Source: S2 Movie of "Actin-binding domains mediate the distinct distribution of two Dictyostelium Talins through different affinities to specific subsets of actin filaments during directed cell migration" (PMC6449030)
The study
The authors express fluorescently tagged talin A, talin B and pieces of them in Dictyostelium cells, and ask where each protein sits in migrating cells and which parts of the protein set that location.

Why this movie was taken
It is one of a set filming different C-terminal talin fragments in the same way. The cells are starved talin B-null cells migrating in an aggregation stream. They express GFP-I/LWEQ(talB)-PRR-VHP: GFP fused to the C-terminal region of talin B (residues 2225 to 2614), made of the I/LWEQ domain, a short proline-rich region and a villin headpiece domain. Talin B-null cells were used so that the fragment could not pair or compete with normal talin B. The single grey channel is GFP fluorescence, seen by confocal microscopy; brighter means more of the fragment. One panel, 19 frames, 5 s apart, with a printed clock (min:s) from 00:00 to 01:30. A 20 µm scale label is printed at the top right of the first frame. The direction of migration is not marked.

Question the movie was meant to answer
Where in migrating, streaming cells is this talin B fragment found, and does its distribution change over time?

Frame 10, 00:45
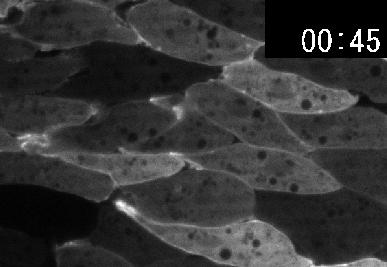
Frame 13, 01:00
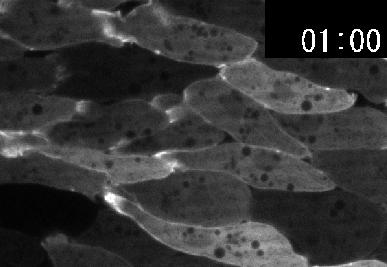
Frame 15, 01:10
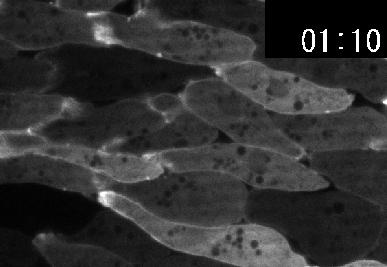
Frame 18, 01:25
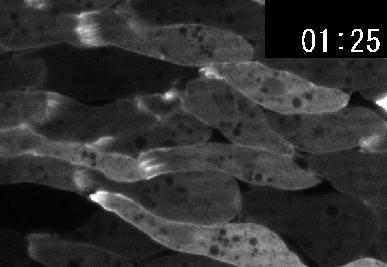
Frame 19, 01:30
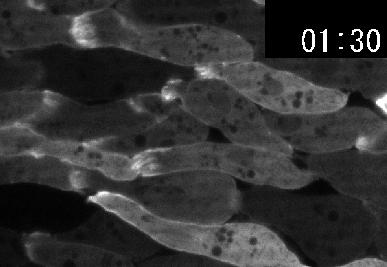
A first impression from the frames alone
Two fronts reorganise into parallel ribs running roughly along the migration axis. Frames 16-19 show compact patches resolving into several roughly parallel bright streaks in two different cells, each while facing the rear of the cell ahead. The front entering an open gap looks like an uninterrupted patch instead, though it is cut off at the edge. Villin headpiece modules in other proteins often bind actin, including bundles. Inference: contact with a rear may pleat the membrane or organise bundles, perhaps interdigitating with the cell ahead, so ribs might be an end-to-end contact structure rather than a general front feature.

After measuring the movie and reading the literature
Streaks in one crawling amoeba's front at contact
In one of seven scorable cell fronts in this movie, the talin B fragment clearly formed a few side-by-side streaks as the front covered the tail of the cell ahead, but the paper's own figure shows similar streaked fronts and nothing shows that contact causes them.

The cause of these ribs is untested: there is no usable free front, membrane label, actin label or z-stack, and my profile test covered only the two named fronts. Starved amoebae here crawl leftward head to tail, with a GFP-tagged C-terminal piece of talin B marking their fronts. The first reader saw two fronts form parallel ribs against the rear ahead and suggested a contact structure.

Clear ribs occur in 1 of 7 scorable fronts or end patches, weak ones in 1, and none clear in 5 (by eye, not blind). In the follower behind the small bright cell, separate oblique bands appear at frames 17-19. Profiles give three main peaks about 7-8 px apart at frames 17 and 18, one being the cell edge, with prominence 33-150 grey levels against flat-area noise of about 2.4. The bands tilt 17-28 degrees and turn, so row texture does not explain them. Three measurements temper this: texture contrast did not rise as ribs appeared, coherence is as high at ordinary cell edges, and the patch faded at frame 15 before being rebuilt. In the uppermost cell the broad band is certain but separate streaks are not; they lie near image rows, and coherence is 0.20-0.37.

Contact as cause is not supported. The gap front is clipped and saturated, so its smoothness means nothing. The VHP-only movie shows broad, mostly smooth end bands, and full-length talin B shows no clear ribs in noisier, mostly free fronts. The other two movies label the rear.

Fig 4A, the same construct in streams, is the most useful evidence. One large front has several axial streaks where it meets another cell, while another, bordering dark space, is also beaded or ribbed. An unlabelled cell could fill that space, so contact specificity is weakened, not disproved. S2B has a front with two parallel streaks. The text I read reports only leading-edge localisation and in vitro bundling. My word search failed its own check, and Figs 2, 3, 6, 7 and S1, S3, S4 were not opened.

Best reading, inferred: a thin overlapping front is cut face-on, and ordinary ruffles or actin bundles marked by a bundling fragment show as streaks. The unribbed patches show that sectioning alone is not enough. Fragment-induced bundling and interdigitation remain possible. The only paper opened is the source; searches found no description of contact ribs. What is new is a 10-15 s time course in one cell, so interest is low. A mixed two-colour stream with membrane and actin markers, comparing free and contacting fronts, would decide it.

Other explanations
1. Contact-induced ribs (the first reader's idea): about 8%. For: P2 ribs appear while its front covers the leader's tail. Against: clear ribs in 1 of 7 scorable fronts, smooth contact bands in S4, ribbed or beaded front apparently beside a dark gap in Fig 4A. Its needed control, a free front, is saturated and clipped.
2. Interdigitation with the leader, some streaks belonging to its rear: about 10%. For: both cells fluoresce and the bright zone overlaps the leader's end at frames 13-16. Against: streaks point back into the follower at 17-19. Ownership cannot be resolved with one colour.
3. Bundling induced by the overexpressed fragment: about 12%. For: in vitro bundling; no clear ribs in S1 with full-length talin B. Against: S1 is noisier with mostly free fronts, so not a matched control.
4. Artefact (compression, rows, motion during exposure): about 5% for P2, as the oblique turning axis and peak prominences argue against it; about 40% for separate streaks in P1. Saturated pixels number 70-102 in the whole frame at frames 16-19.

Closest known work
Nearest paper opened: PMC6449030 (the source, and the only paper opened). Same construct, leading-edge localisation, in vitro bundling and ribbed fronts pictured in Fig 4A. What is left as new is only the time course of streaks in one cell; ribs are not named in the passages I read.
Abstract or excerpt only, not opened: PMC7213982, tail-following in Dictyostelium, same head-to-tail arrangement, no ribs mentioned; PMC4861126, talin B and Rap1 in adhesion, no ribs; PMC9270954, CARMIL-GAP at the leading edge and streaming, no ribs; PMC2538570, branched actin reorganising into bundles in vitro, a general route to ribs.
Five main searches plus one on talin A found no paper on head-to-tail contact ribs in Dictyostelium streams, but the index covers open papers by title and abstract only. Ruffles, microspikes and bundles at leading edges are established knowledge.

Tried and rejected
Coherence as a stand-alone test: rejected, cell edges score as high. Rising texture contrast as a sign of rib formation: came out against, no rise in P2. Row origin: rejected for P2 (oblique, turning axis), not for P1. Gap front as a negative control: rejected as clipped and saturated. Bottom front as comparison: no clear ribs, but partly saturated. S3 and S5 as controls: rejected, label is rear-enriched. Text search for ribs: void, failed its positive control. Not run: profile test on the other five fronts and on other movies, blind counting.

